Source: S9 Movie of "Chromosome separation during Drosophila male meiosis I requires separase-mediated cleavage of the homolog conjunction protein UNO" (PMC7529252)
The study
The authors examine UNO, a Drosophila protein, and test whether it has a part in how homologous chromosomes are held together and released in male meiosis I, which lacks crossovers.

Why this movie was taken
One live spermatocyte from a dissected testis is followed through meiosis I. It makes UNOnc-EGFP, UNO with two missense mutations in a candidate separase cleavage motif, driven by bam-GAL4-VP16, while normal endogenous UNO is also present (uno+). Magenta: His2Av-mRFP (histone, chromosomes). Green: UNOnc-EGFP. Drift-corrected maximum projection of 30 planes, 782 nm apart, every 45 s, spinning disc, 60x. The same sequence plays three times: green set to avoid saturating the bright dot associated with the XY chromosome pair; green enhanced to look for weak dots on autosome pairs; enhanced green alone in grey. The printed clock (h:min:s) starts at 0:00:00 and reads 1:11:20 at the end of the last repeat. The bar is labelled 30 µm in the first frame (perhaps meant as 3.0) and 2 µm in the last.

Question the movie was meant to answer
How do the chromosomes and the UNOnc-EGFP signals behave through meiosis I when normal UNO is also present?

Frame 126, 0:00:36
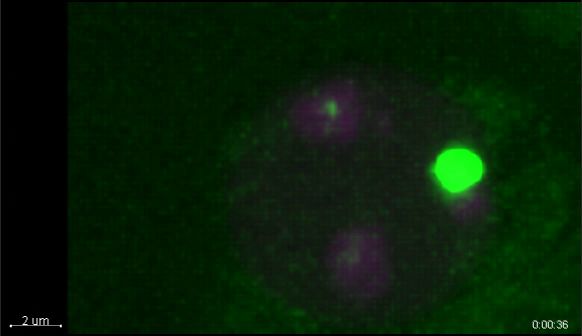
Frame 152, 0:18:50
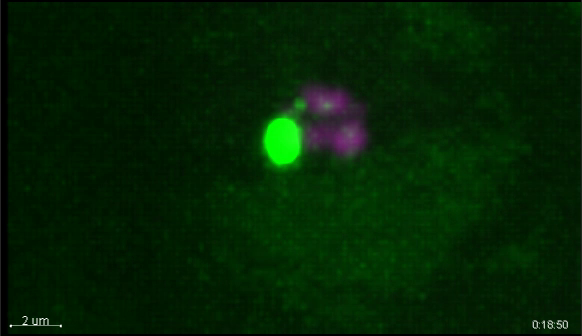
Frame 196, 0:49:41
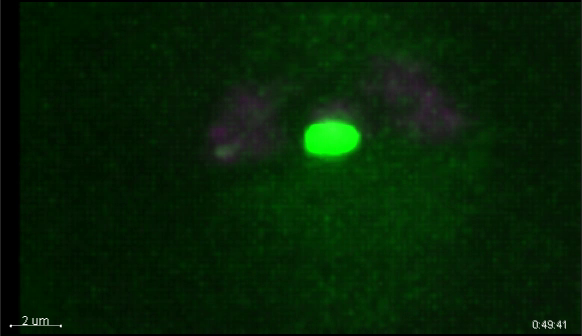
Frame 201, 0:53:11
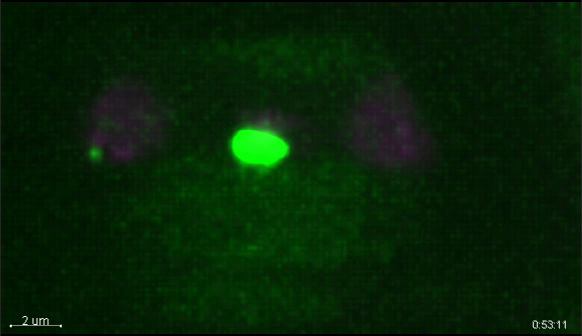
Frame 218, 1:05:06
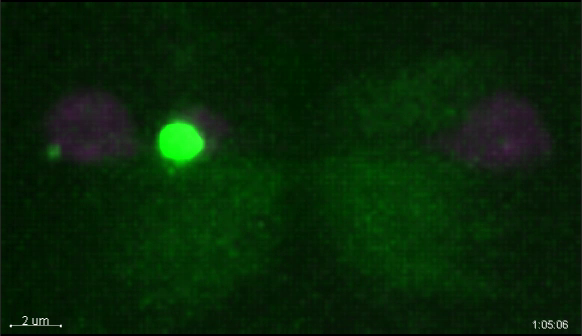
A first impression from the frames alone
Surviving UNOnc dot runs ahead of the chromatin toward the pole and has no counterpart in the far set. Seen: at 0:46:10 the dot lies clearly beyond the histone signal on the poleward side. It then sits at the set's outer edge through at least 1:07 (still present at 1:11:20 in the EGFP-only pass), and the far set shows no stable partner. Inference: it could be a centromere-proximal site or chromosome 4 arriving first, or a UNOnc body that has left chromatin and been carried to the spindle pole, perhaps by minus-end-directed transport. The last would be an undescribed fate for a linker that cannot be cleaved.

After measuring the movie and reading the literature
Uncut linker dot leads one chromosome set
In one dividing fly sperm precursor, a spot of uncuttable chromosome linker moved mostly as one piece to the outer edge of one chromosome set and briefly passed it, perhaps because it sits on the tiny fourth chromosome.

No centromere or chromosome 4 marker is present, so the identity of this dot cannot be tested here. What is seen is narrower than the first reader's title. In one cell a compact dot starts between the separating autosomes, crosses the left set over about four frames, and at 0:46:10 lies 15 pixels beyond that set's edge. It exceeds the edge in 7 of 29 measured frames, but by more than 10 pixels in only one; thereafter it is an edge dot. It appears in both enhanced repeats.

The far set has no stable or equally bright partner. It is not proved empty: its brightest spot exceeds matched background in 3 of 29 frames, and weak spots recur near the same side of that set. A minor second spot is also present at separation. An unequal division of the protein is therefore as plausible as an undivided dot.

The best explanation is UNOnc left on chromosome 4. The paper says that this chromosome carries too little labelled histone to be recognised by it, and labels a similar off-chromatin dot as chromosome 4 in another cell of this genotype. With identified centromeres, one of two chromosome 4 centromeres in one cell lies well ahead of chromatin. Histone exceeds distance-matched controls under our dot at its furthest point.

Several results count against this. The other chromosome 4 centromere in that cell does not lead the set. The histone excess is found in one frame and not at other outlying positions. In S10, the only other cell of this genotype, the chromosome 4 dot is lateral and then stretches between sets. Dot brightness overlaps with that on large autosomes, and the saturated XY dot hides the path through metaphase. A large-autosome residue, or less likely a freed body, remains possible. What moves the dot is untested.

The comparison movies show dots staying in bridged chromatin without normal UNO (S7, S8). With cleavable UNO, autosomal dots vanish and XY remnants reach the outer edge before fading (S3), so an edge position is not special to the mutant protein. These were read by eye.

The source paper already states, citing this movie, that autosomal UNOnc dots persist, and figures chromosome 4 in Fig 7E and S7. The passages I read do not mention one-sided fate or chromosome 4 splitting, and three searches found no such report. What is left as new is a single-cell lead: 1 of 2 cells of this genotype. Counting chromosome 4 centromeres at each pole would settle it.

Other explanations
(1) Residue on a large autosome, about 22%. For: overlapping brightness; strong-plus-weak split at frame 187; weak intermittent far-set spots. Against: the paper says such dots stretch and weaken (seen in S10), while this one stayed compact. (2) UNOnc body freed from chromatin and carried poleward, about 12%. For: beyond visible chromatin at 191-193, and histone under it is significant in only one frame. Against: it stays at the nuclear edge afterwards. Motor transport was not tested and speed was not compared in reliable microns. (3) Piece of the XY dot, about 5%: contact in metaphase is unresolved; no piece was seen leaving. (4) Artefact, about 1%: present in both enhanced passes and in all 29 measured frames. A dimmer or deeper far partner is a separate possibility and is not excluded.

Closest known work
PMC7529252 (source, opened) is nearest: same persistence of autosomal UNOnc dots, a chr 4 dot labelled in this genotype, and a chr 4 centromere leading in an MNM-EGFP cell. Left as new: in one cell, nearly all the label of one dot ends at one set's outer edge. PMC9767379 (opened, one keyword passage): restates the UNOnc block in uno mutants; no chr 4 match. PMC6538143 (opened, no chr 4 match). Seen in search only: PMC7529219, PMC4847790, PMC9612826. Three searches returned no report of chr 4 fate with UNOnc; only openly licensed titles and abstracts were searched.

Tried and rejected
Brightness as chromosome identity: overlapping classes, rejected. Search for red maxima off chromatin returned XY chromatin, uninformative. Tracing through metaphase failed beside saturated XY. First script failed to import. 'Far set empty' withdrawn: 3 of 29 frames exceed background. 'Chr 4 normally leads' withdrawn: 1 of 2 centromeres in one cell. Absolute speed not given because scale bars conflict.

